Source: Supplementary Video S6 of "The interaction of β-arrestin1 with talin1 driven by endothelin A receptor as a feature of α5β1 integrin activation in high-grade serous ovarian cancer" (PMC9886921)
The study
The authors culture human ovarian cancer cells and test how endothelin-1 (ET-1), acting through its receptor ETAR, relates to α5β1 integrin activity and to the cells' behaviour on mesothelium and matrix.

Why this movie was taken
It is one condition of a mesothelial clearance assay, in a series with control, ET-1 and inhibitors. One cancer cell spheroid (about 1,000 cells seeded) is placed on a monolayer of human primary mesothelial cells on fibronectin. ET-1 (100 nM) is given with ATN161 (1 µM, added 30 min earlier), a peptide antagonist of α5β1. Single panel, phase contrast or transmitted light with magenta overlay; magenta is probably CellTracker Deep Red, which pre-labelled the mesothelial cells. The spheroid line is probably SKOV3, but the text also names OVCA433. Methods give a ×20 objective and 24 h at 30 min intervals; this file has 25 frames, so its interval is uncertain. No clock or scale bar.

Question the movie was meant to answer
With ET-1 and ATN161 both present, does the mesothelial layer beneath and around the spheroid change over time, and how?

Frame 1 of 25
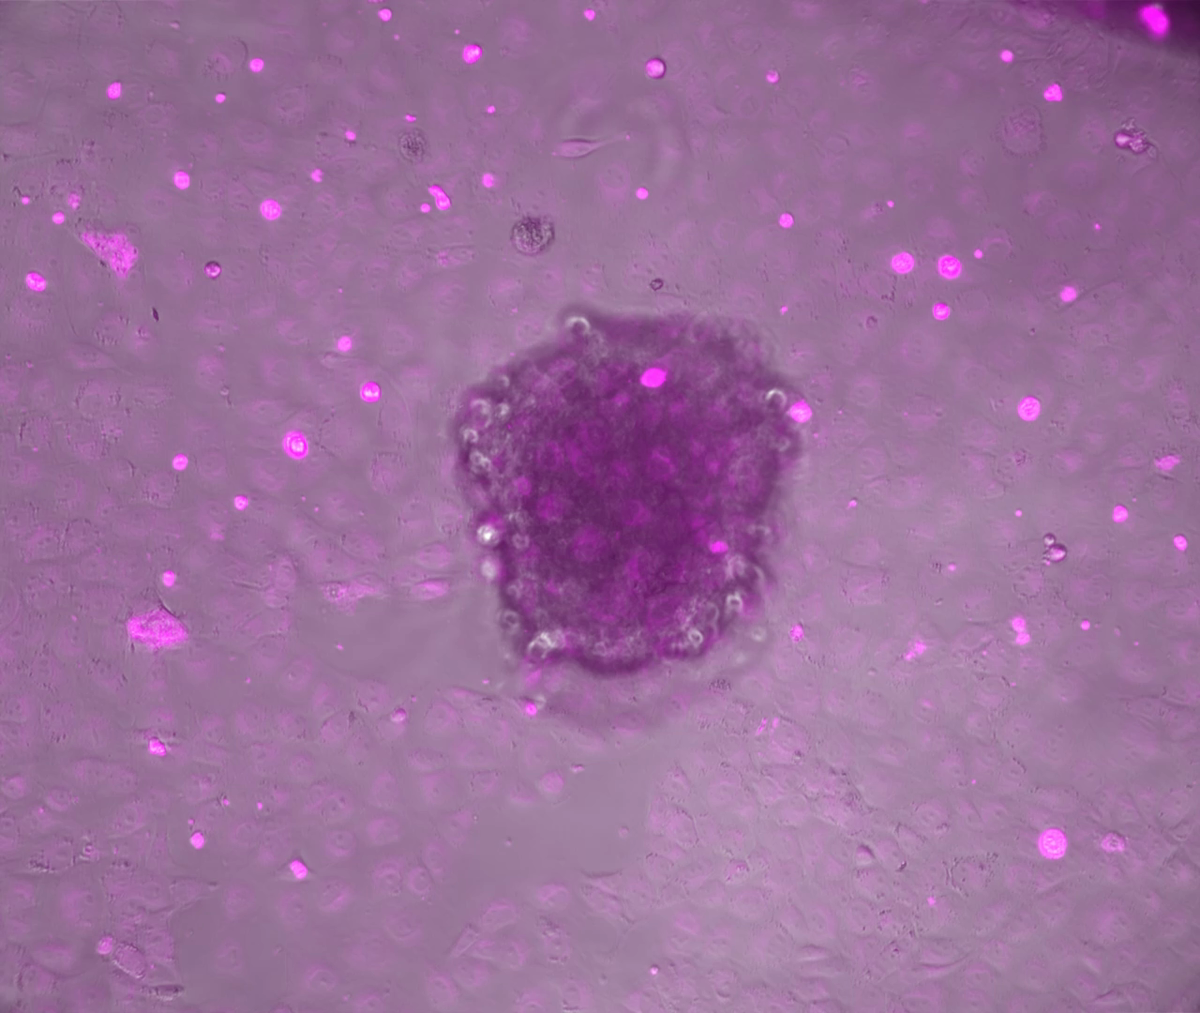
The spheroid is a compact, multilayered ball of ovarian cancer cells resting on a sheet of human mesothelial cells, the lining that tumour aggregates meet when they seed the peritoneum. In other clearance assays, opening the mesothelium depends on integrin contact with matrix and on actomyosin force (PMC8337086). Here ET-1 should drive ETAR signalling in the cells that carry the receptor. ATN161 is described elsewhere as inhibiting integrin-dependent signalling without blocking adhesion (PMC2361324), so the test is whether clearance proceeds with that signalling weakened, not with cells unable to hold on.

The mesothelium starts almost unbroken beneath the spheroid. Separated from the transmitted light, the label (probably CellTracker) shows cell after cell as a ring around a dark nucleus, as closely packed under the cancer cells as outside. The layer below can therefore be followed even though the mass blocks light. The smooth patches beside and below the spheroid lack label and have sharp cellular borders, so they are gaps already present and must not later be counted as clearance.

The spheroid has an abrupt border studded with rounded cells and no flattened fringe. The scattered round, intensely labelled bodies are probably loosely attached or dying mesothelial cells.

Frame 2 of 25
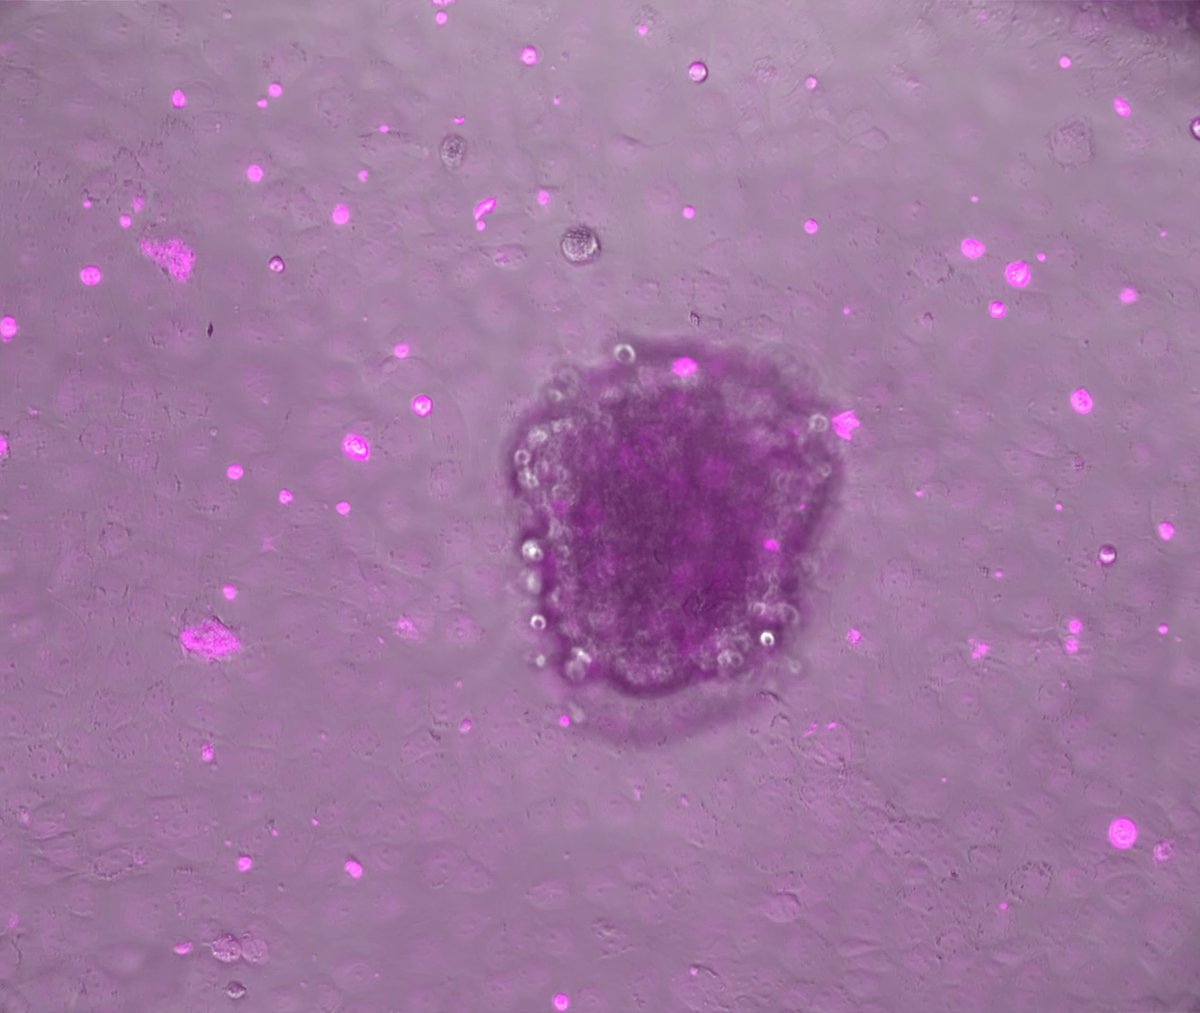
The mesothelium is closing its old gaps while a new one opens beneath the spheroid. Labelled cells now fill the gap beside the spheroid, and only about a fifth to a quarter of the lower one stays label-free. The bordering cells have probably spread over exposed fibronectin, much as other epithelia close small wounds. Because the label fills in as well as the surface texture, sharper focus alone does not explain it, and ATN161 at this dose has not stopped mesothelial spreading.

Under the spheroid, left of its centre, a small patch has lost its ring-shaped cells, while those around it remain. It covers no more than about a tenth of the footprint and is probably the first sign of clearance, with mesothelial cells retracting or being pushed apart; local cell death could begin the same way.

The cancer cells keep an abrupt, rounded border and send out no flat front. Most of the spheroid's shift is shared with the whole field, but it has also slipped toward the lower gap by about 4% of its diameter relative to the mesothelial cells, so its hold on the layer is not yet firm.

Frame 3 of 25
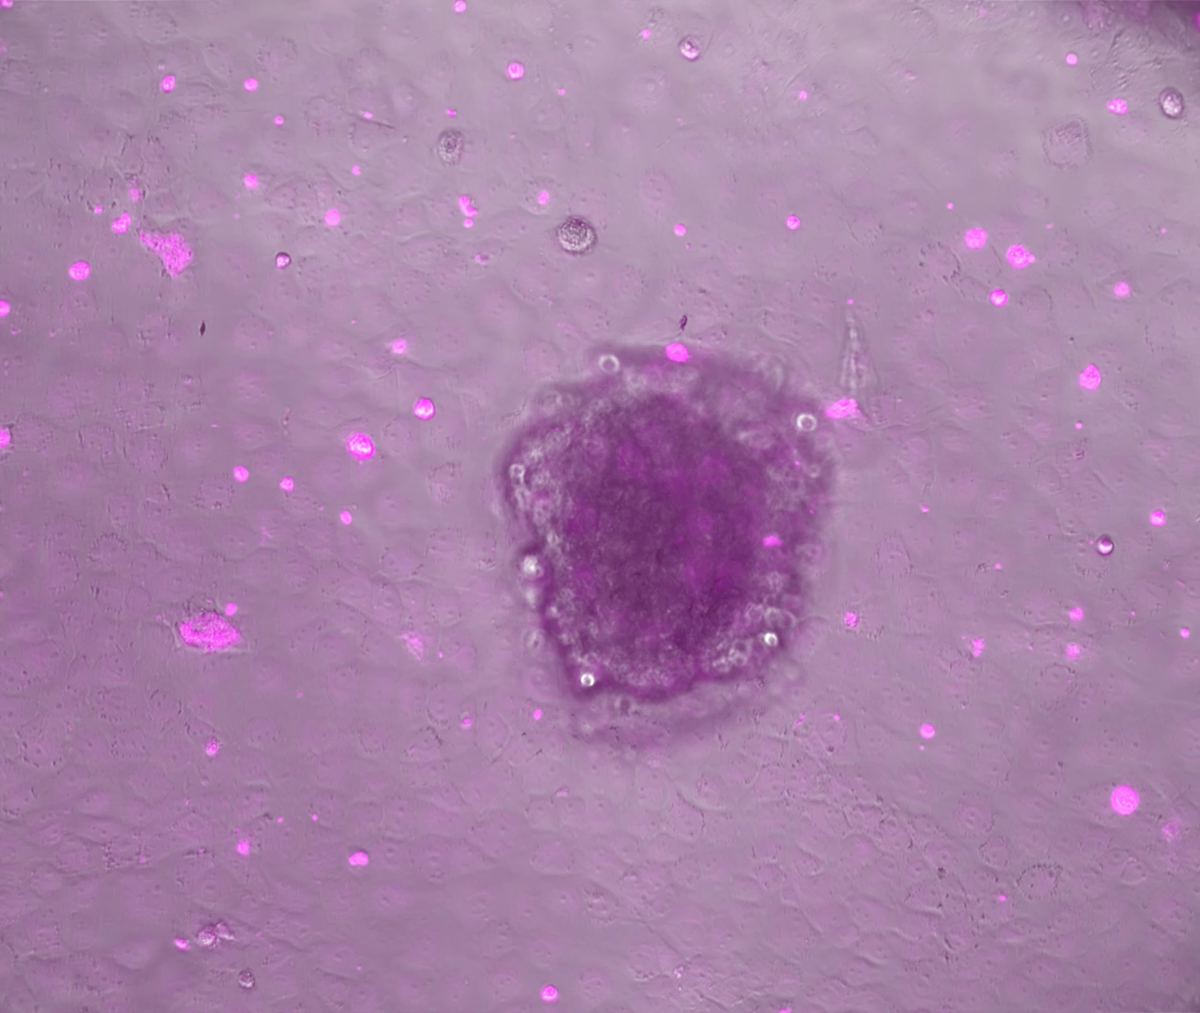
Clearance is under way beneath the spheroid: the label-free opening in the mesothelium has nearly doubled to roughly a tenth to a fifth of the footprint. It lies toward the left flank, and intact ring-shaped cells still border it, so the loss is local, not a general fading of the dye. Unlabelled cancer cells probably occupy the space, but the movie has no marker for them.

Outside, the sheet holds and the spheroid has not begun to spread over it. The lower gap is now filled with labelled cells, which supports true closure by the mesothelium, although crisper texture across the field shows that focus has also improved. The same layer thus closes one kind of gap while another widens under tumour contact.

At the spheroid's upper shoulder, a tapered, weakly labelled body now stands beside the intensely labelled cell, which has become more elongated. This could be a mesothelial cell contracting or stretched by traction from the rim, or a cancer cell extending a process; a loose cell that settled there would look similar, so it needs to persist before it counts as an interaction.

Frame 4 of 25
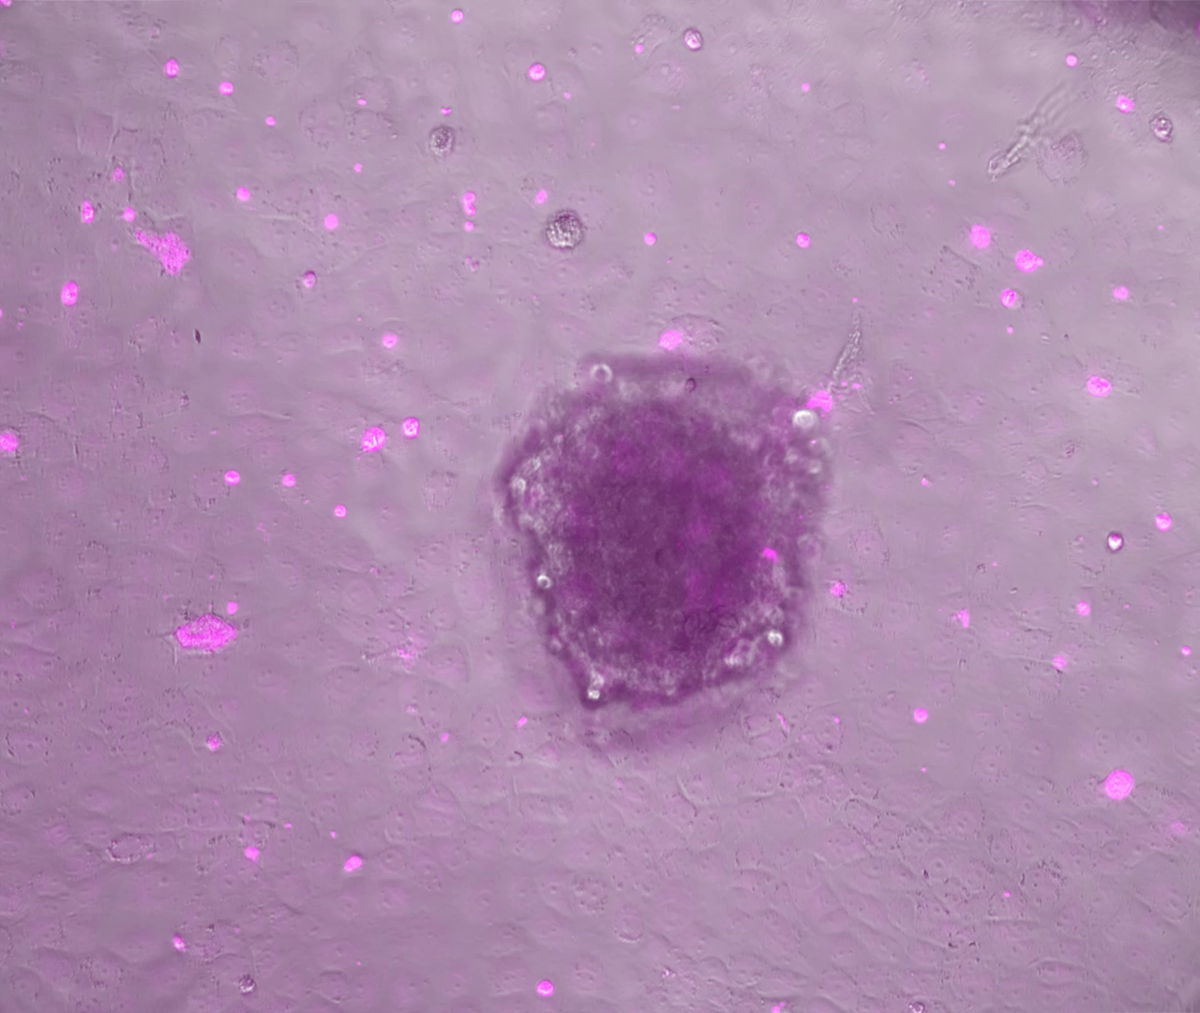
The mesothelium keeps opening beneath the spheroid, where the label-free area has grown to between an eighth and a quarter of the footprint. Ring-shaped mesothelial cells still line its border and fill the layer between it and the spheroid's edge, so the clearance starts under the mass and has not reached the outside. Beyond the rim, labelled bodies move in different directions with no shared outward drift; mesothelial cells are probably jostling and carrying attached bodies along.

The spheroid has slid a little farther over the layer, toward the gap that closed below it, and a labelled body that began inside its upper outline now stands at or beyond the rim. Much of that emergence comes from the two moving apart, so it need not mean active expulsion.

The tapered body at the upper shoulder persists, which argues against a briefly settled loose cell. It is narrower and more ridged, and the intensely labelled cell at its base now abuts the rim. A similar ridged, elongated body has appeared well away from the spheroid, so such shapes do not require contact with the cancer cells, and my traction explanation is weaker.

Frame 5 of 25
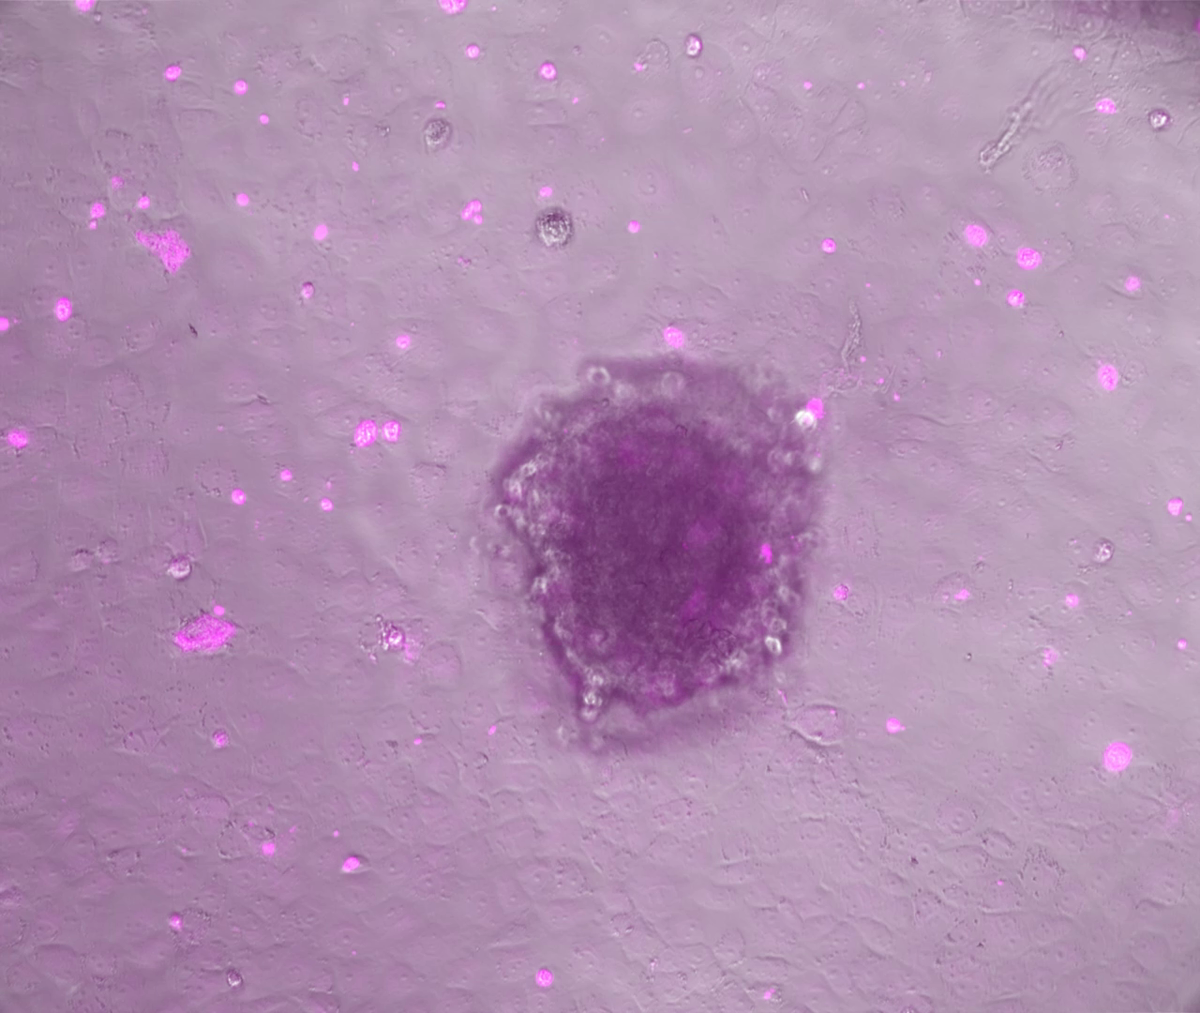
The mesothelial opening is still widening out of direct view, now to about a fifth to a quarter of the spheroid's footprint. Its edge advances between individual labelled cells and leaves some projecting inward, as expected when neighbours separate one by one; traction, pushing or cell loss could each do this. ATN161 has therefore not prevented the first stage of clearance.

Outside, mesothelial cells change shape without forming a gap. Beside the spheroid's lower right edge, one flat cell now has thick, curved borders and a lens-like outline where only faint contours lay before. It is probably contracting or lifting its margins, and it is a separate event from the opening underneath.

Two rounded, refractile bodies have appeared in the sheet well to the left, one over a weakly labelled cell. They could be cells rounding for division or detachment, or loose cells that have settled. The tapered body at the upper shoulder has shortened and pulled away from the rim while the labelled cell stays there, so they were probably separate and a stable traction link is less likely. The spheroid has a few more rounded cells at its rim but no spreading front.

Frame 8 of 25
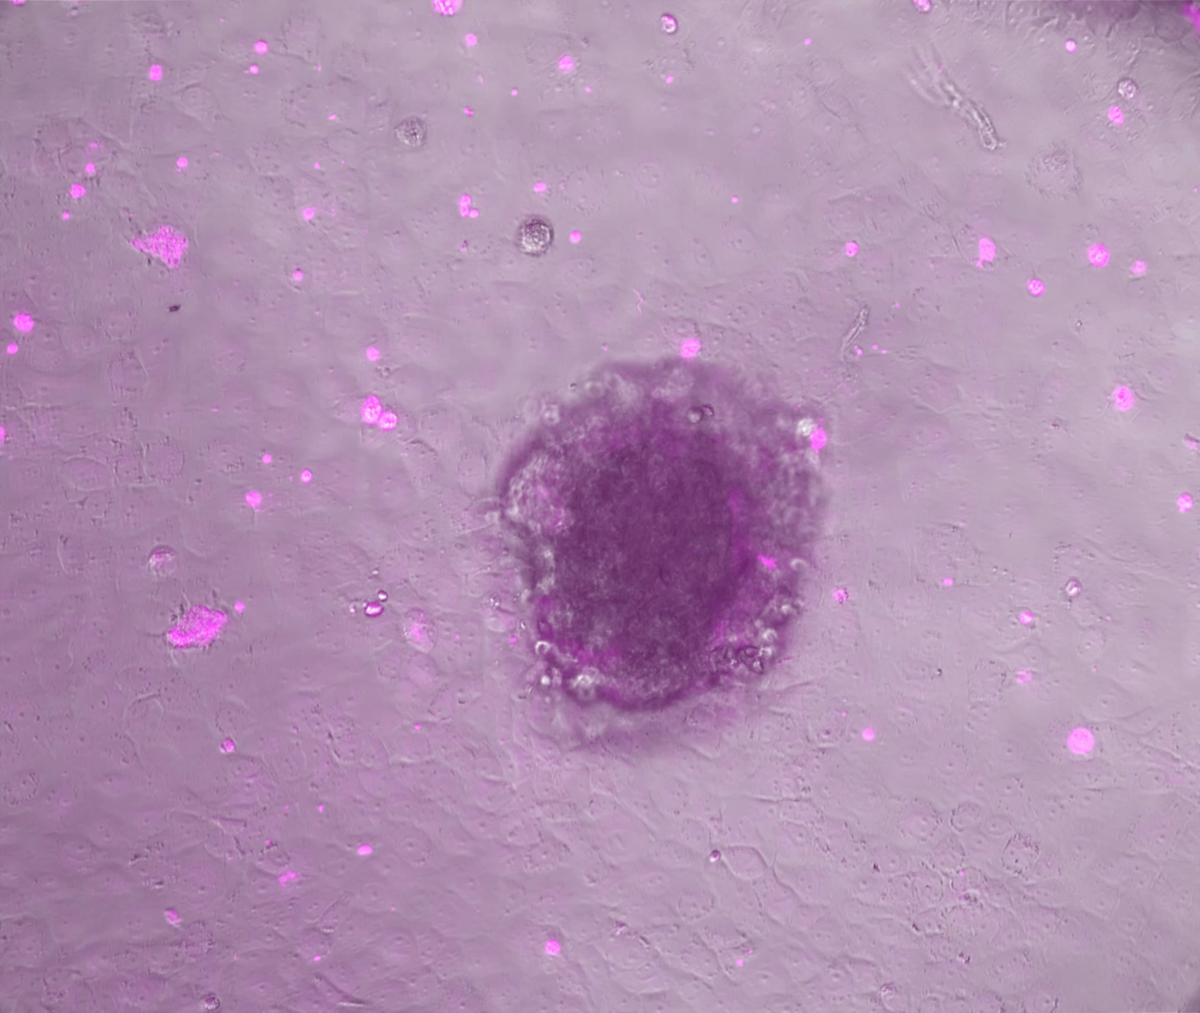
The spheroid is clearing the mesothelium beneath it without spreading outward. The label-free opening has grown from about a quarter to more than a third of the footprint, and brighter label now lines its margins. Mesothelial cells are probably being displaced and crowded at the edge, since simple dye loss or death would not build up label there. This also explains the stronger signal along the lower rim.

Above the opening, the spheroid stays thick. The pointed corner at its lower left has drawn in while the neighbouring flank filled out, leaving a smoother outline. Cancer cells are probably rearranging under cell-cell adhesion and cortical tension; they can open the layer below while keeping their cohesion.

The visible sheet stays continuous up to the border. The lens-like cell lost that shape by the next frame and left no gap. To the left, the weakly labelled cell lengthened, then shortened as it separated from the refractile bodies, so they were probably neighbours. Farther away, the ridged body swung around its lower end, suggesting a tethered cell or strand. Mesothelial motion beyond the rim remains local, without a shared outward direction.

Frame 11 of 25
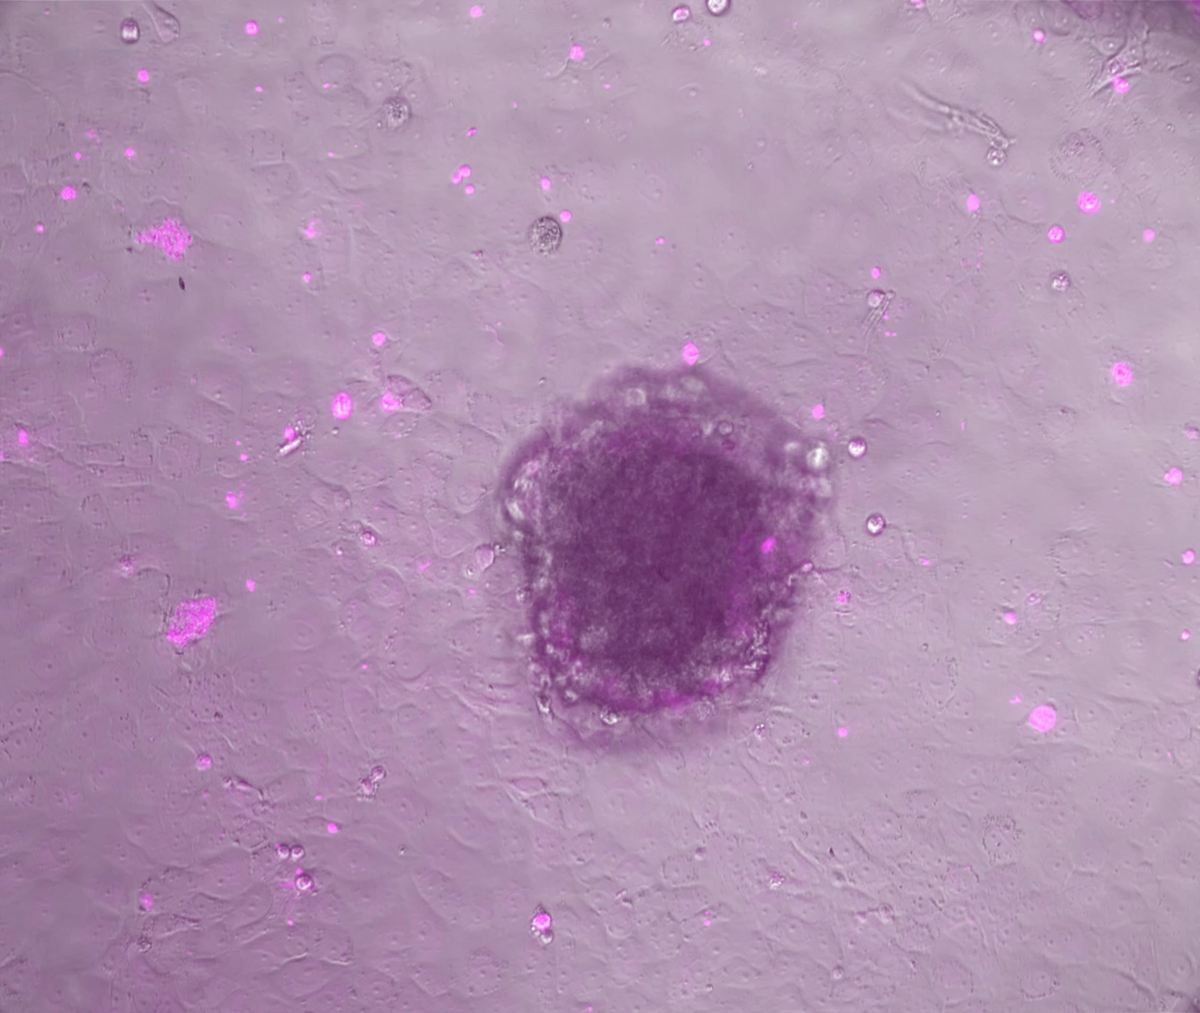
The clearance beneath the spheroid continues, and the label-free opening is now a little under half of the footprint. Mesothelial label is concentrated in an arc along the lower margin and along the sides, which fits cells being pushed or pulled outward and packed between the opening and the spheroid's edge. Their displacement is hidden by the overlying mass, so the flat cells outside still appear to reach an intact border.

The spheroid remains cohesive. Its right flank has drawn in below a now prominent upper shoulder, giving a more angular right side with nearly the same footprint, so cancer cells are probably shifting locally under uneven tension, perhaps linked to the changing support below. At that shoulder, a rounded, weakly labelled body sat against the rim and now stands just clear of it. It may be a shed cell or a mesothelial cell or loose body displaced from the contact.

More rounded, refractile bodies now dot the mesothelial layer, including far from the spheroid. Some cells may be rounding for division or dying, while others may be settling. To the left, two labelled bodies have separated, and one now lies in or on a clearly outlined flat cell, consistent with attachment or uptake.

